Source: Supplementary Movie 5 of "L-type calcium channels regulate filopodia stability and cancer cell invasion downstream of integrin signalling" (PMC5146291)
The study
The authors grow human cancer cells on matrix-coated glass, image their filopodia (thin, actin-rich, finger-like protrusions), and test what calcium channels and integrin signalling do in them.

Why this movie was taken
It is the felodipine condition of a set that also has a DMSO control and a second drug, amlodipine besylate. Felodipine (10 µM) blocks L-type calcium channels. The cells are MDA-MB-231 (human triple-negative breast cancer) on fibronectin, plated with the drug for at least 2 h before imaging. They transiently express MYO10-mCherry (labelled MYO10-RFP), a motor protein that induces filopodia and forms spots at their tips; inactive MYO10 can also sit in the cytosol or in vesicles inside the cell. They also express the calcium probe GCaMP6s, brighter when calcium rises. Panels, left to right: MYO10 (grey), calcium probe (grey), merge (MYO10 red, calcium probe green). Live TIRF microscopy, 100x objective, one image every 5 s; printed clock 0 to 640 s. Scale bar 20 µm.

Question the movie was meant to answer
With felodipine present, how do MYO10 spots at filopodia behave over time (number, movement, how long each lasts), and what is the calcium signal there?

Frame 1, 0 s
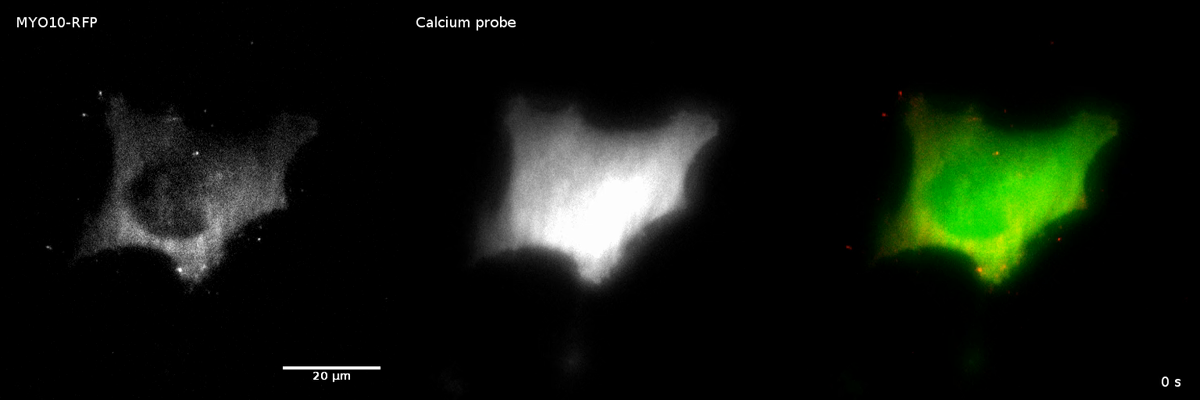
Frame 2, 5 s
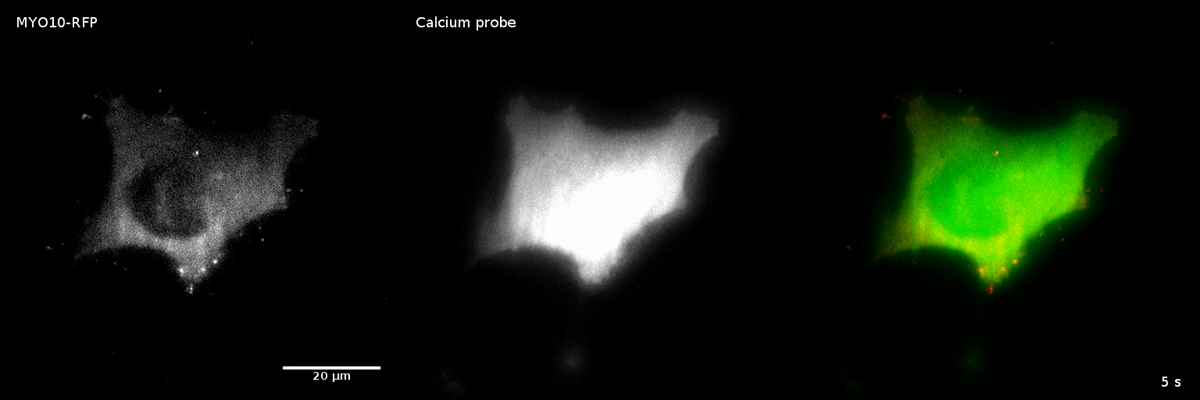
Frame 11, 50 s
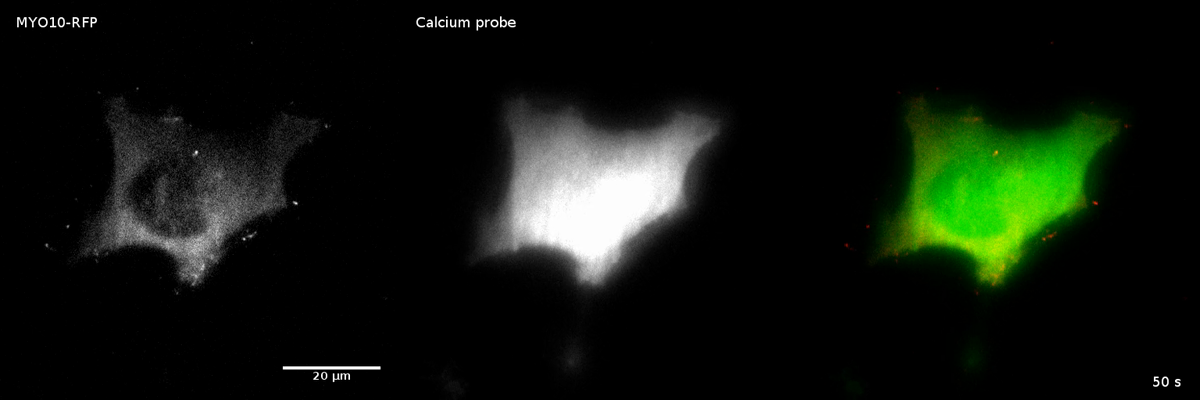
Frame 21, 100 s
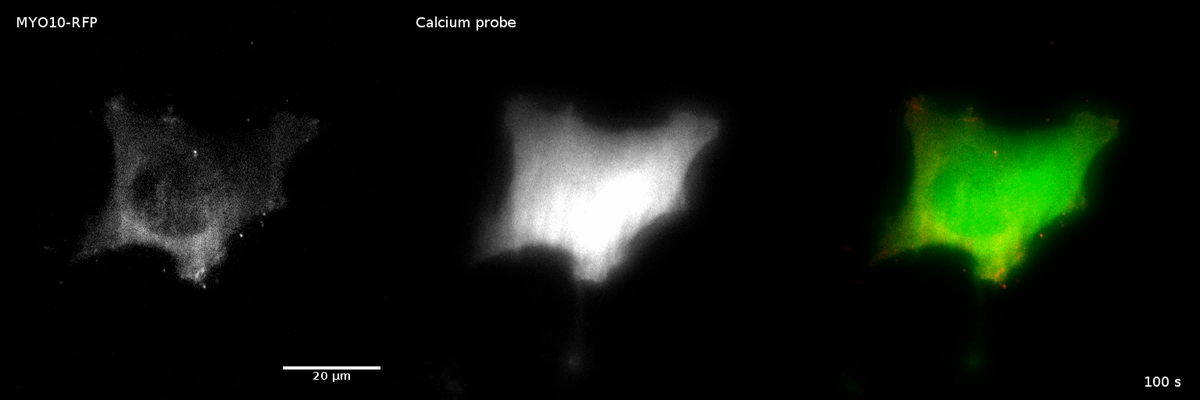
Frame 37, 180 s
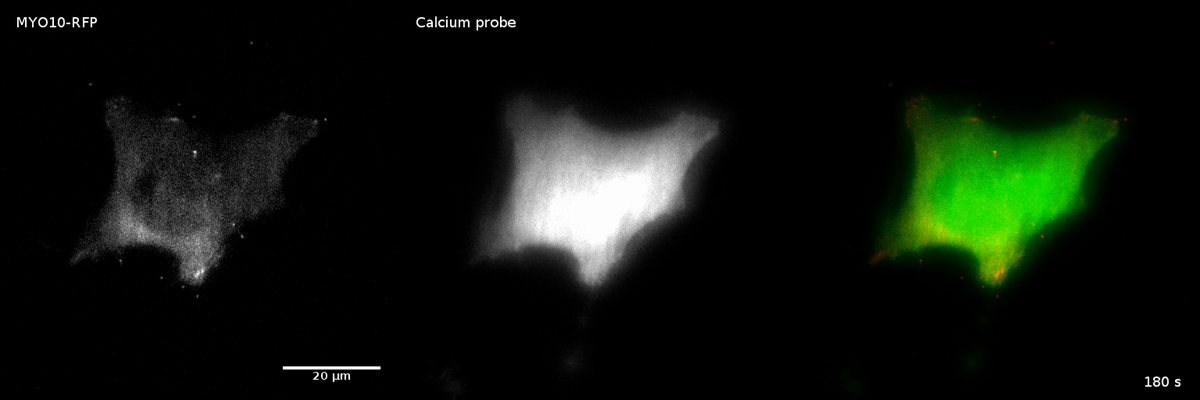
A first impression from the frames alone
A fixed MYO10 bar lies along the edge for almost ten minutes, then fades. Seen: a short MYO10 band, roughly 3 µm long, runs parallel to the membrane with a small peak pointing outward. It stays in place from 0 s to about 585 s while tips nearby come and go, has a brighter end at times (for example 475 s), and is nearly gone from 600 s. The notes do not explain it. Inference: MYO10 could be held at an actin arc or adhesion under tension, at the shared base of filopodia, or at a small retraction-fibre root. This would be a stable MYO10 pool that is neither tip, cytosol nor vesicle.

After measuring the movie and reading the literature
Long-lived MYO10 band at an edge cusp
In one drug-treated cancer cell, a thin band of the filopodia motor MYO10 stayed at one small corner of the cell edge for almost ten minutes, brightening and dimming, and vanished when the cell's outer margin as a whole lost signal, so its end says nothing special about the band.

What cannot be tested comes first: there is no actin, adhesion or membrane label and no bleaching experiment, so what holds the band is inference. It is one band in one cell.

The band is real. A MYO10 strip about 3 µm long and near resolution in thickness sits on the felodipine cell's upper edge to about 595 s. It beats an inner-cytosol control in 116 of 118 frames, keeps its row, and has no counterpart along the rest of that row. It is not unique: 12 persistent MYO10 patches lie near this cell's margin, and two are brighter.

The first description needs two changes. The band is fixed in place but its content moves: the brightest point ranges over 2.5 µm while the cytosol beside it barely shifts. And it does not fade alone. From about 575 s, three other edge sites lose MYO10 detail and free tips fall from about 17 to 7 per frame, while an inner vesicle stays sharp. A retracting or lifting margin is the likely cause; a true release of MYO10 is not excluded.

The band lies at the base of a cusp with a MYO10 spike pointing outward. He and colleagues (PMC5651867) saw MYO10 move along the edge and gather at adhesion sites that become filopodium bases. That fits here. What remains new is only duration without a clear launch, and even that is qualified: spots appear in the zone above in 10 of 118 frames and their origin is unknown.

Some results go against a special pool. Brightness follows the adjacent cytosol (rho 0.73). My earlier claim of no ridge in the calcium probe was too strong: there is a small excess, beyond every control point on the arc. It is far smaller than the MYO10 excess, 4.7% against 64%, shows no peak, and mostly remains after MYO10 fades. A fold or closer margin is thus a contributor and the main rival, at 27%, against 50% for bound MYO10 at a protrusion base.

No other movie has an exact copy (0 of 4). The DMSO and amlodipine cells show looser edge patches that wander or are broader, so nothing ties the band to the drug, and one cell per condition could not.

The paper shows this cell in Fig. 4c, with an unlabelled mark at the spot. Supplementary Figs 2, 6 and 7 show no obvious equivalent. A reviewer's question about stable spots concerned an earlier, replaced movie. This is a modest, single case of a known kind.

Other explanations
1) Fold, thicker or closer margin collecting cytosolic MYO10: 27% (raised after). For: probe excess above every control point on the arc (3.1, max 2.6), rho 0.73, fades with the margin. Against: 64% against 4.7%, and no probe peak. 2) Filopodium or retraction fibre lying along the edge: 13%. For: narrow, about 3 µm. Against: no tip and no lateral sweep. 3) Mature focal adhesion holding MYO10: 7%. For: fixed site. Against: parallel to the edge; talin adhesions in Movie 7 carry no MYO10 band in 8 sampled frames, a weak test. 4) Camera or codec artefact: 3%. For: within about 2 degrees of a pixel row. Against: row offset 34 in the band, 2.3 beside it, about 0 elsewhere on the row; no exact repeated frames. 5) Debris on the glass: unlikely, since it redistributes and disappears.

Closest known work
Nearest, opened: PMC5651867. MYO10 moves laterally along the edge of COS7 cells and clusters at vinculin/integrin-beta1/Arp2/3 sites that become filopodium bases. Same: edge-parallel gathering and redistribution at a protrusion base. Left as new: only the duration (about 590 s) without a clear launch, in 1 cell; whether their sites ever last so long was not checked. Also opened: PMC6689027, myosin IIA at bases of MYO10-induced filopodia goes with longer life; different motor. PMC2229861, edge lines of active mDia2 converge into filopodia; MYO10 only as a tip marker. Not opened (abstracts only): PMC4167701, PMC6345628, PMC11527427.

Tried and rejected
Earlier statement that the calcium probe has no ridge at the band: corrected; there is no peak, but a small excess. Defocus as cause of the fade: rejected. Camera-row artefact: rejected. Movement only from uneven illumination: not supported, the cytosol centroid does not follow. Bleed-through from MYO10 as source of the probe excess: unlikely, the brighter vesicle gives only 1.2 for 61.8. Persistence by box maximum: not discriminating, not used. Calcium link: rho -0.26, not interpretable. Searches on retraction fibres, concave edges and lateral bundles found no closer paper.

